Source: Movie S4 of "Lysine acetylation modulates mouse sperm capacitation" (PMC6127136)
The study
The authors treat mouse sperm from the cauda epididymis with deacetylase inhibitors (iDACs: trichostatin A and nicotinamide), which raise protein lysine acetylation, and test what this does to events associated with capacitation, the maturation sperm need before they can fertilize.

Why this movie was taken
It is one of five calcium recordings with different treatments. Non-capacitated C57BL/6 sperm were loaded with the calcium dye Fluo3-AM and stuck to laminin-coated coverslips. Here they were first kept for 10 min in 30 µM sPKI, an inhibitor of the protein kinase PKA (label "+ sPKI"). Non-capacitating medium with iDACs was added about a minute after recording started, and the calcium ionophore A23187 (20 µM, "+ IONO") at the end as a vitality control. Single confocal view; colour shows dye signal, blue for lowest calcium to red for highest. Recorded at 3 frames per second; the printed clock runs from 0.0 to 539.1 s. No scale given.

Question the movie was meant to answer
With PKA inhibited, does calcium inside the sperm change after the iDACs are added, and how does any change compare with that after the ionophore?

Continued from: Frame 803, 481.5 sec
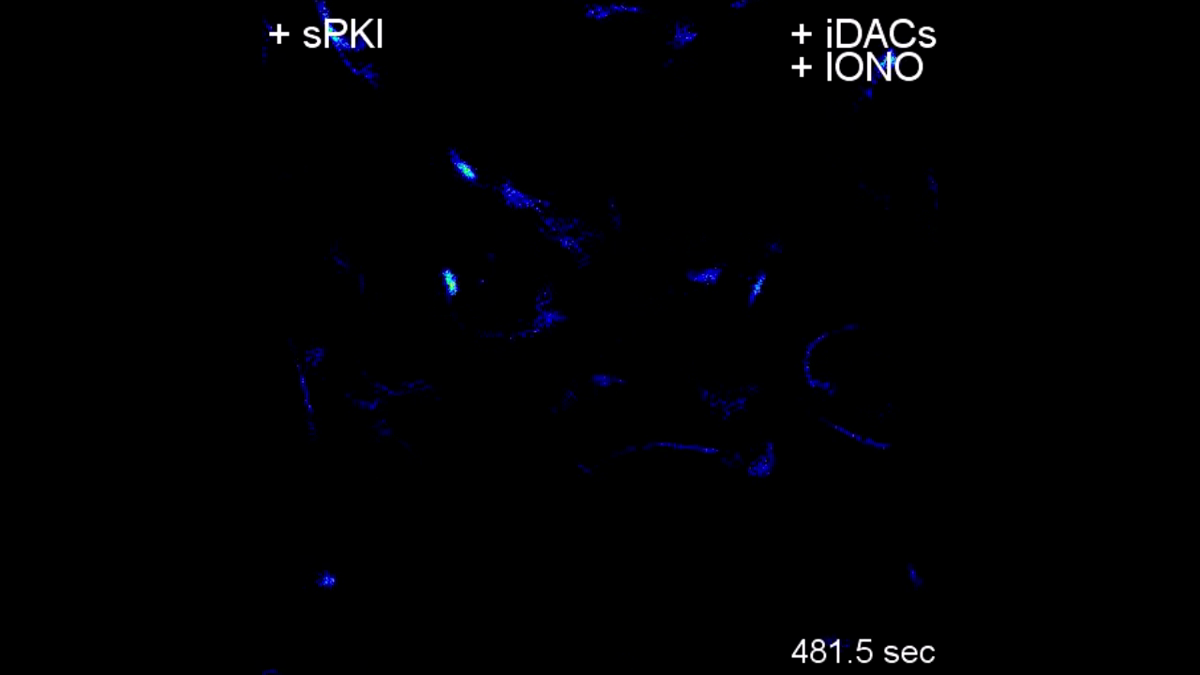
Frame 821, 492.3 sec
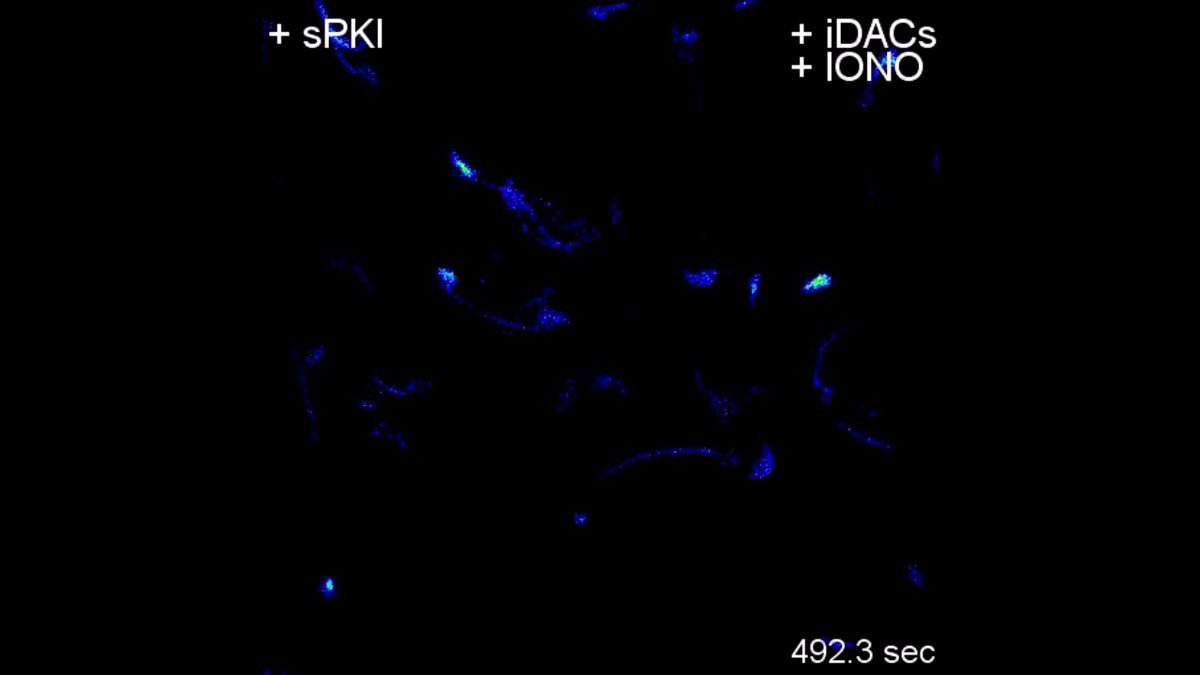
Calcium continues to climb under A23187, with the area of detectable Fluo3 up by about another quarter over 11 seconds and the fixed heads still gaining; pumps may be slowing the rise but have not stopped it. The hooked head dims and broadens again over about ten seconds, which strengthens the view that its earlier brightening came mostly from rolling. The midpiece from the central group's lower head stays low until about 484 s, then swings up toward the hooked head and remains there, while both heads hold position. A second reversal of this kind favours flagellar bending over drift.

The isolated compact head, which appeared after the ionophore, becomes brighter and stays so for several seconds. This is a candidate calcium rise, though its outline also changes. A head-sized body beside the narrow head is faint at about 488 s, then reaches mid-scale in under four seconds as it shifts by about half a head length. It may be the newcomer, last seen faintly nearby, drifting back into the section; ionophore-driven entry or membrane failure could add to the jump.

At the far end of the central group, the segments repeatedly alternate between compact and splayed within one to three seconds, suggesting residual flagellar bending or loose tethering.

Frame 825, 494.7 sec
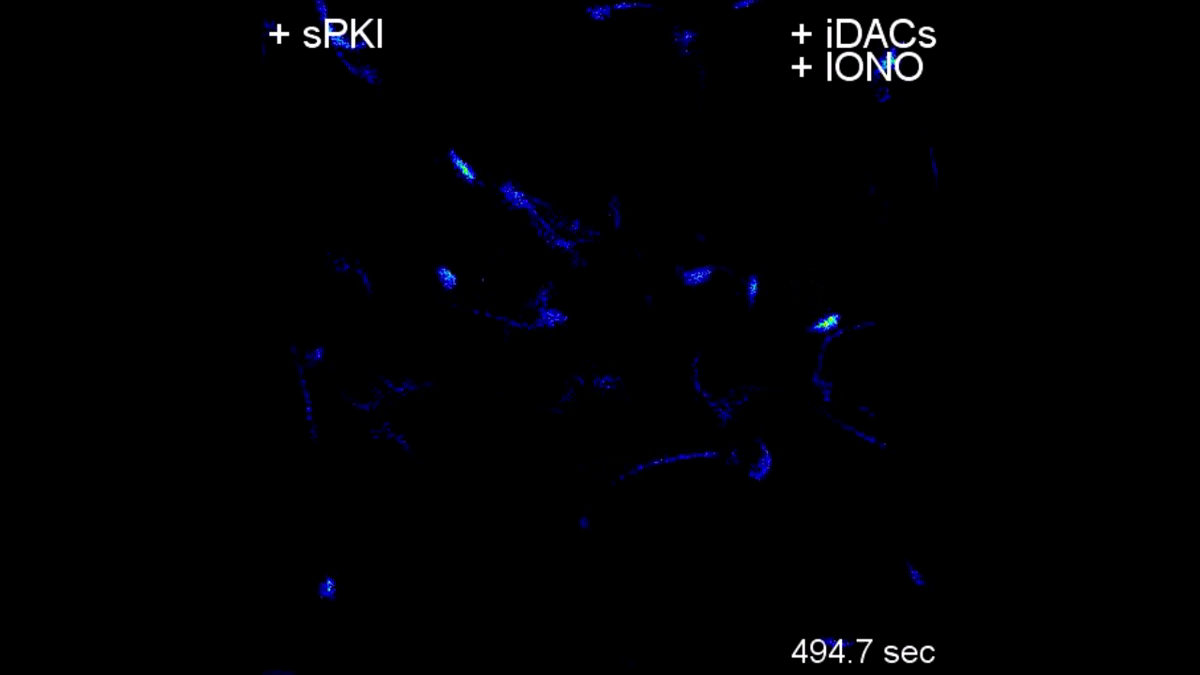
Calcium stays raised in these PKA-inhibited sperm nearly 90 seconds into A23187, with no measurable shared change over these two seconds. Most heads and midpieces keep their low Fluo3 signal, and the central group's end head only flickers as its outline broadens and narrows.

The bright head beside the narrow head holds its place for about a second, then shifts sideways by about a head length within the next 1.2 seconds, ending beside the curved midpiece. Its neighbours barely move, so this cell is loosely held or free, carried by a residual flagellar bend or passive swinging. This favours movement into the optical section as the source of its earlier jump. Its signal survives the move, though, so its calcium may also be high.

The isolated compact head begins to dim within these two seconds, which weakens the candidate calcium rise noted earlier and makes rolling or a shift in the optical section more likely.

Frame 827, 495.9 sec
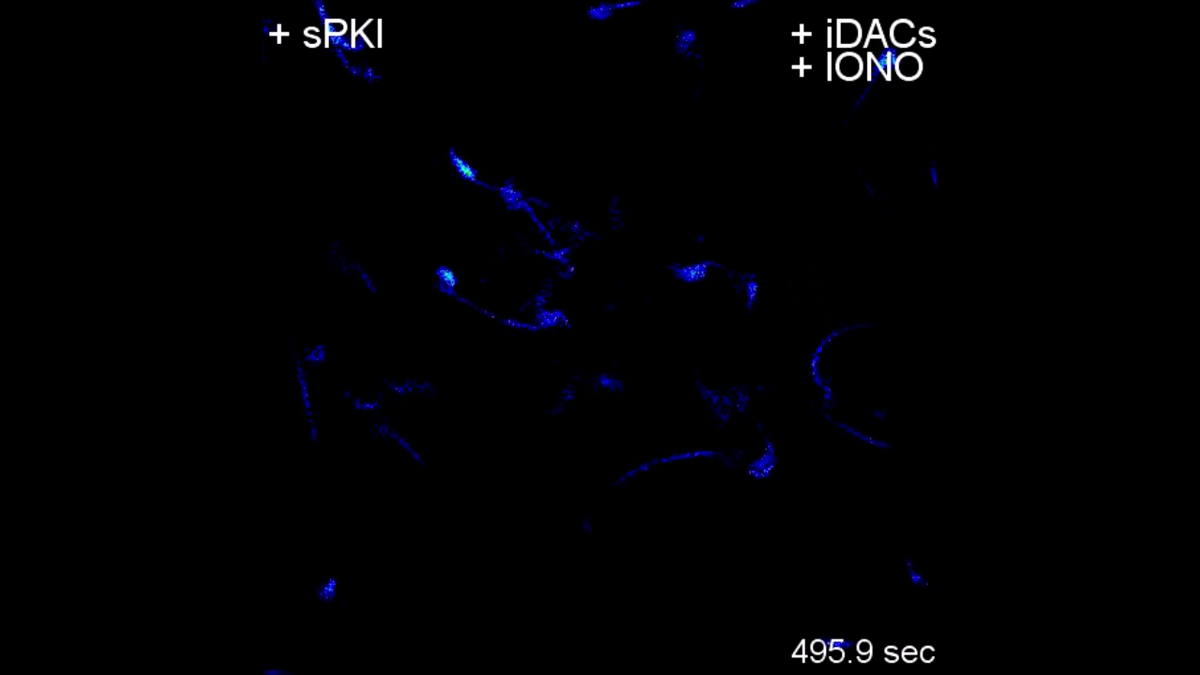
These PKA-inhibited sperm keep their raised calcium under A23187, with no shared step within this second, while some cells continue to move. The bright head beside the curved midpiece disappears within 1.2 seconds. It had just moved about a head length, so it most likely left the optical section. PMCA4 would be unlikely to clear that much calcium so fast with ionophore present. Sudden membrane rupture could release the dye, but nothing here shows it.

The curved midpiece changes from a kinked, broken line into a smooth arc, and two midpieces become continuous, one beside the central group's end head and one running from its lower head toward the hooked head, with no clear brightening of the heads. Flagella settling into the section explain this better than fresh calcium entry. Other segments look splayed or ladder-like, probably because they moved during the scan. That fits residual flagellar bending, though passive swinging could do the same.

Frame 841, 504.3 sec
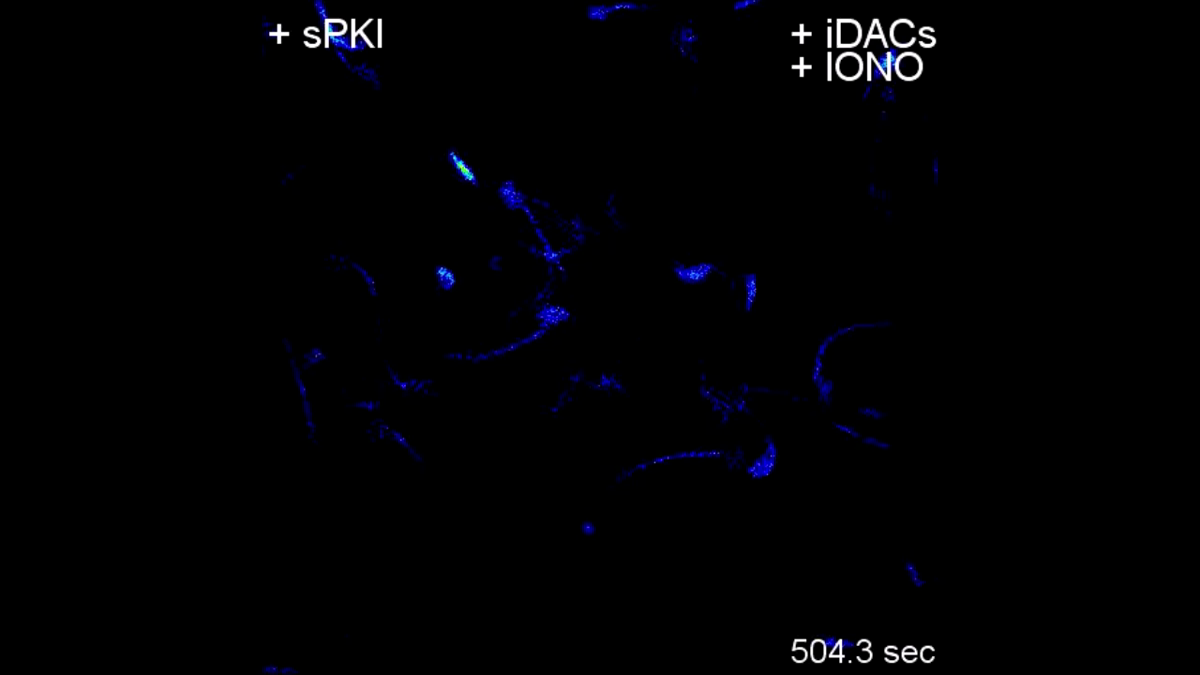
Calcium in these PKA-inhibited sperm is still creeping up under A23187, more slowly than before, and at least one flagellum may still be bending. The midpiece arching between the lower head of the central group and the hooked head beside it keeps its course until about 503 s. It then swings away from the hooked head by more than a head length within 1.2 seconds, still joined to the lower head, while both heads stay put, much as it did about 20 seconds earlier. It therefore belongs to the lower head or a cell overlapping it. Residual dynein-driven bending probably moved it, although passive pivoting remains possible.

The central group's end head brightens, dims and brightens again as it narrows, broadens and narrows, so rolling explains these flickers better than calcium spikes.

The isolated compact head shrinks and fades over about seven seconds and vanishes. Tilting or drifting out of the section is likely; dye leaking through a failing membrane is also possible, whereas calcium clearance against ionophore is less likely.

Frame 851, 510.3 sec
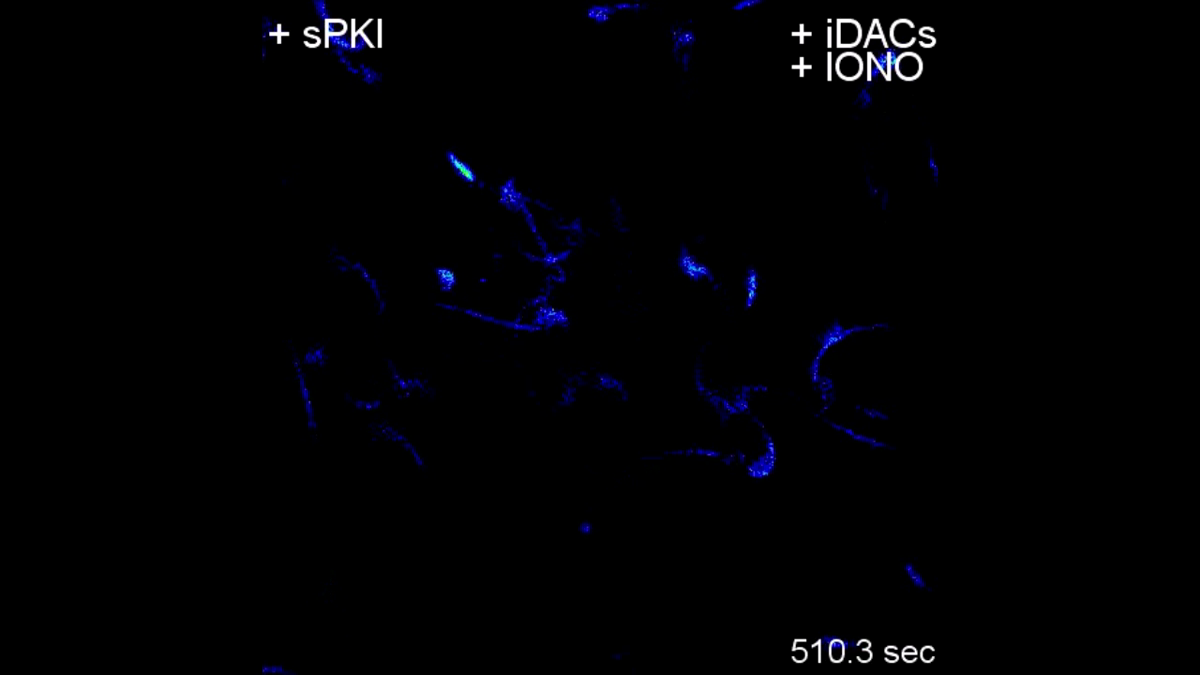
At least one of these PKA-inhibited sperm is probably still beating almost two minutes into A23187, while calcium across the field creeps a little higher. The midpiece of the central group's lower head swings back toward the hooked head within 1.2 seconds, remains there at 506.7 s, has moved away again by 509.1 s and is returning at 510.3 s. Its own head barely shifts and nearby cells do not swing with it. Repeated reversals fit dynein-driven bending of a cell held by its head better than the passive pivoting I had left open, so this cell probably retains ATP and is not immobilized by the ionophore.

Between 506.7 and 509.1 s, a head-sized patch appears on the curved midpiece and persists. It may be the bright head that vanished there earlier, returning dimmer, which would argue against membrane rupture; another cell or a local calcium rise is also possible.

The head beside the narrow head turns as its midpiece appears and then fades, consistent with tilting.

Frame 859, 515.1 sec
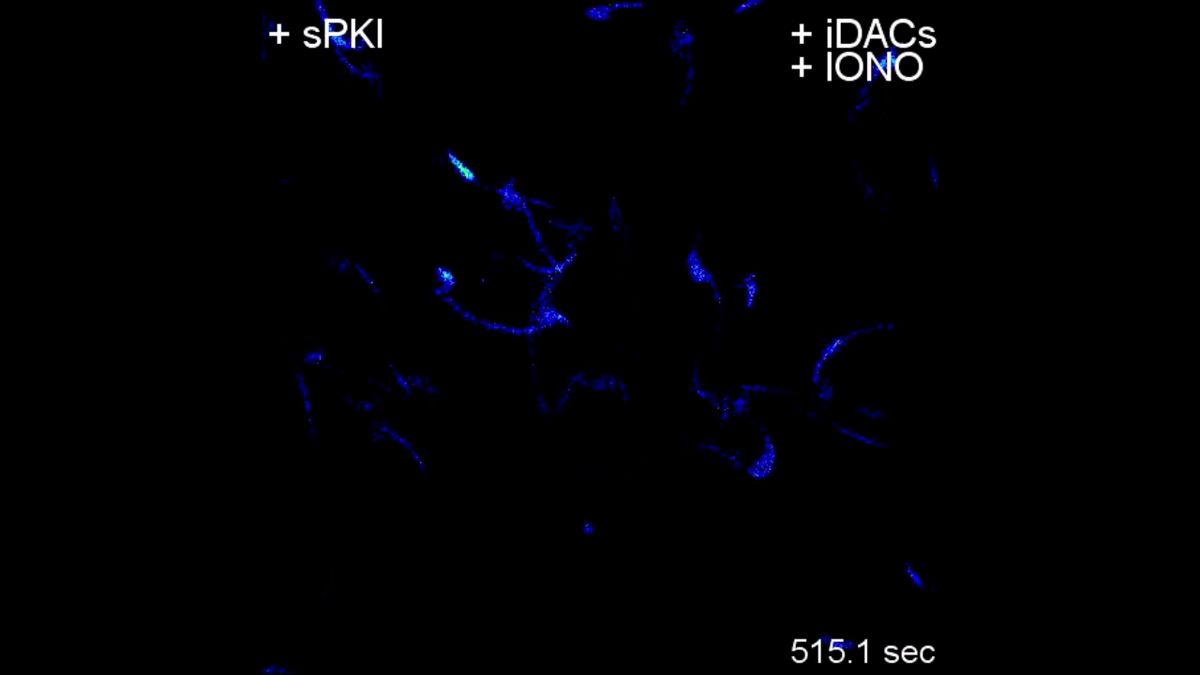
Calcium stays modestly raised in these PKA-inhibited sperm two minutes into A23187, still with no second step, and at least one flagellum keeps moving. The midpiece between the central group's lower head and the bright head beside it reaches that head at 512.7 s, lies lower by 513.9 s and bows up to it again by 515.1 s, while both heads stay nearly in place. The repeated reversals again favour dynein-driven bending, so this cell probably still has ATP.

By 513.9 s a second thin thread runs from the lower head toward the dim curved segment below, and it persists. A sperm has one flagellum, so at least two cells must overlap here, and my assignment of the swinging midpiece to the lower head is less secure. The thread more likely settled into focus than filled with calcium within a second or so.

The patch on the curved midpiece narrows to a line by 515.1 s, which fits a head rolling or leaving the section better than a lasting local calcium rise.

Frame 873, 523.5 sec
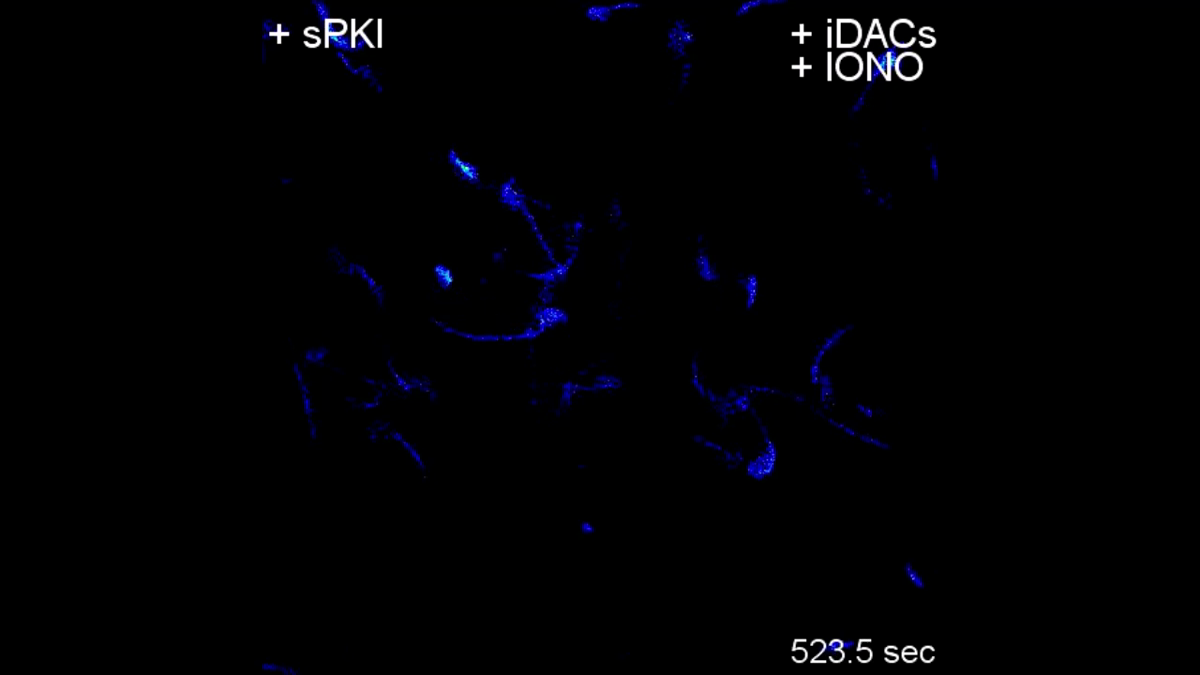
Calcium remains modestly raised in these PKA-inhibited sperm about two minutes into A23187, again without a shared second step, and the midpiece reaching toward the bright head is still moving. It drops away from that head by 516.3 s, is back up by 518.7 s, stays close to it until 522.3 s and lies lower again at 523.5 s. The heads at both ends barely shift, so continued dynein-driven bending, with ATP still available, remains the best explanation.

The second thin thread from the lower head fades out over these eight seconds while the moving midpiece stays visible, which fits a flagellum tilting out of the section better than calcium clearance.

A head-sized patch returns on the curved midpiece at 518.7 s and is gone by 521.1 s. Its repeated coming and going favours an overlapping head rolling through the section over a sustained local calcium rise. Another head dims and loses its midpiece while the compact head beside it holds steady, so tilting is likelier there than dye loss.

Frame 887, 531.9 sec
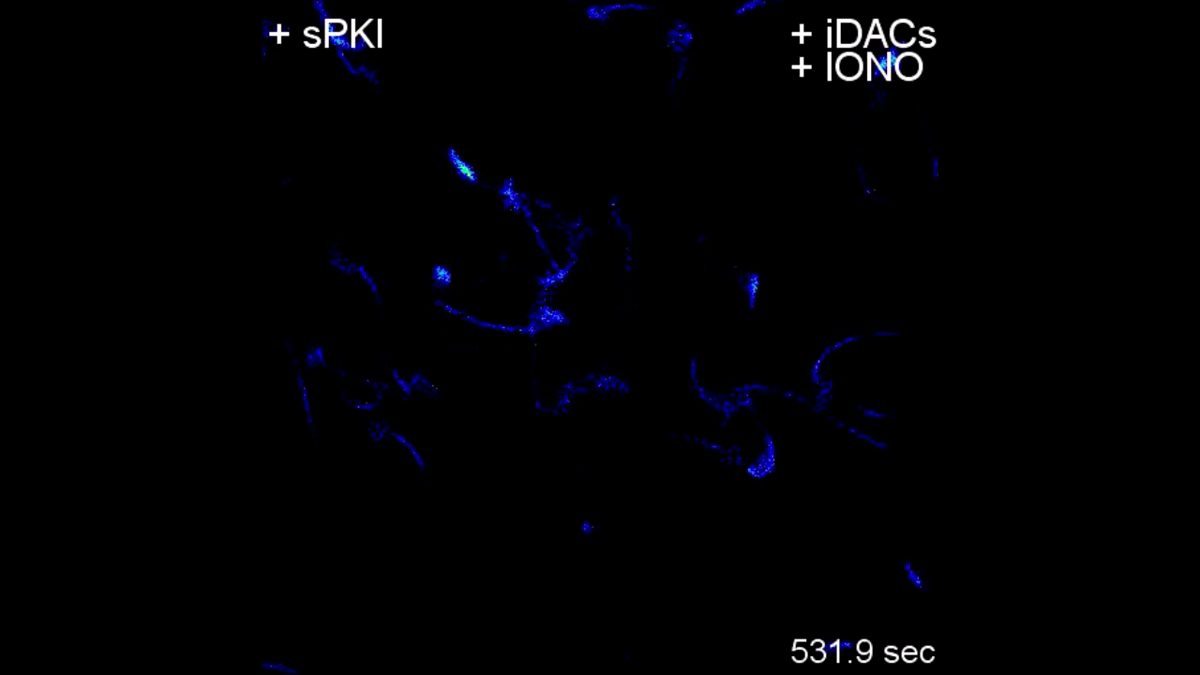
The PKA-inhibited sperm still hold their raised calcium more than two minutes into A23187, creeping up only slightly, and flagellar movement continues. The midpiece between the central group's lower head and the nearby hooked head rises and falls through smaller arcs while both heads stay nearly in place. Another midpiece, near the field edge, keeps its arc until 528.3 s, then bends outward and reaches further by 531.9 s. Residual dynein-driven bending could explain both, although the second may partly be more flagellum entering the section.

The central group's end head flickers less than before and now stays at mid-scale. Its outline is no narrower than it was ten or twenty seconds ago, so rolling does not explain this steadiness. It fits the top of a gradual rise, probably calcium gained under ionophore in a cell that was already brightening beforehand, although slow movement further into focus is not excluded.

The thread below the lower head returns faintly and by 531.9 s joins the dim curved segment, supporting tilt over calcium clearance as the reason it faded. The head beside the compact, steady one disappears by 530.7 s, probably by tilting out, though dye loss is now harder to exclude.

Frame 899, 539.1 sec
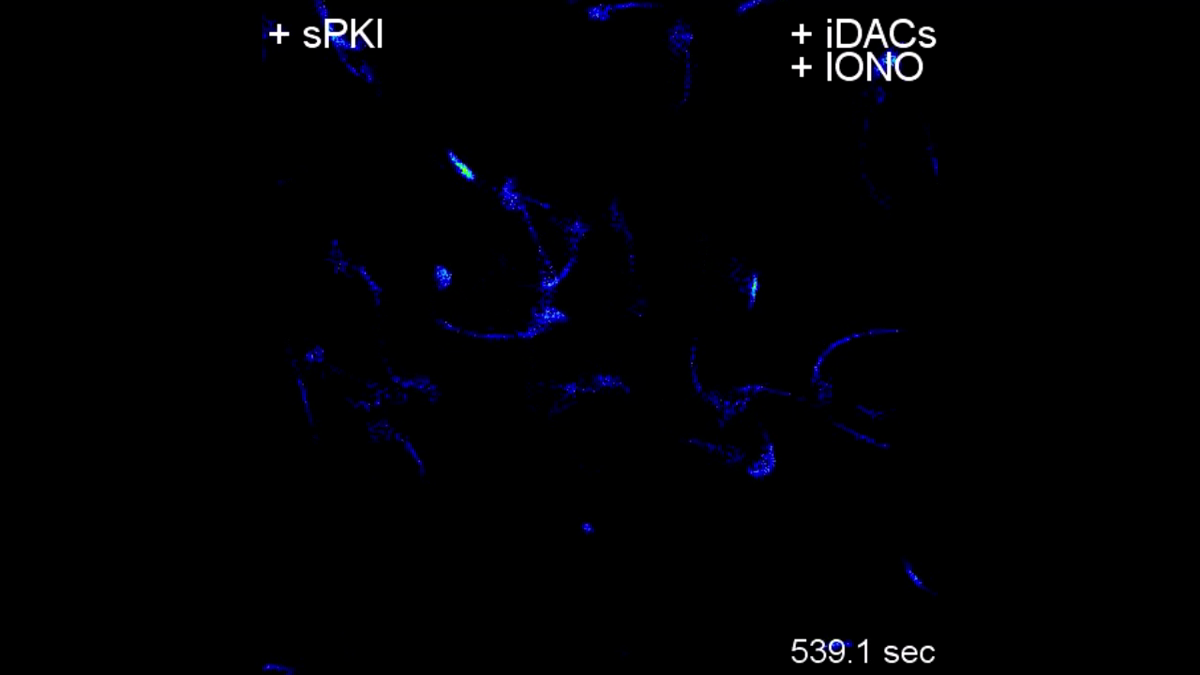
The recording ends with calcium in these PKA-inhibited sperm raised across the field and still edging up more than two minutes after A23187. The flagellum near the hooked head is still moving: its midpiece sinks away from that head until 535.5 s, is back up by 536.7 s and then settles slightly lower, while both heads stay put. At least this cell therefore probably keeps working dynein and ATP. The central group's end head stays at mid-scale, as expected if its earlier gain was lasting.

The thread below the lower head weakens, returns at 537.9 s and is gone at the end, again pointing to tilt. A faint patch beside the narrow head may be the lost neighbour returning, though it is too brief to exclude dye loss.

Overall, iDACs produced no shared calcium rise with PKA inhibited, although one head brightened slowly before the ionophore. Ionophore produced a delayed rise that built for about a minute, slowed, and reached cells across the field. That fits acetylation needing PKA to raise calcium, but requires comparison with iDACs alone. Because most cells remain low on the display scale even with ionophore, a small iDAC response could have been missed.

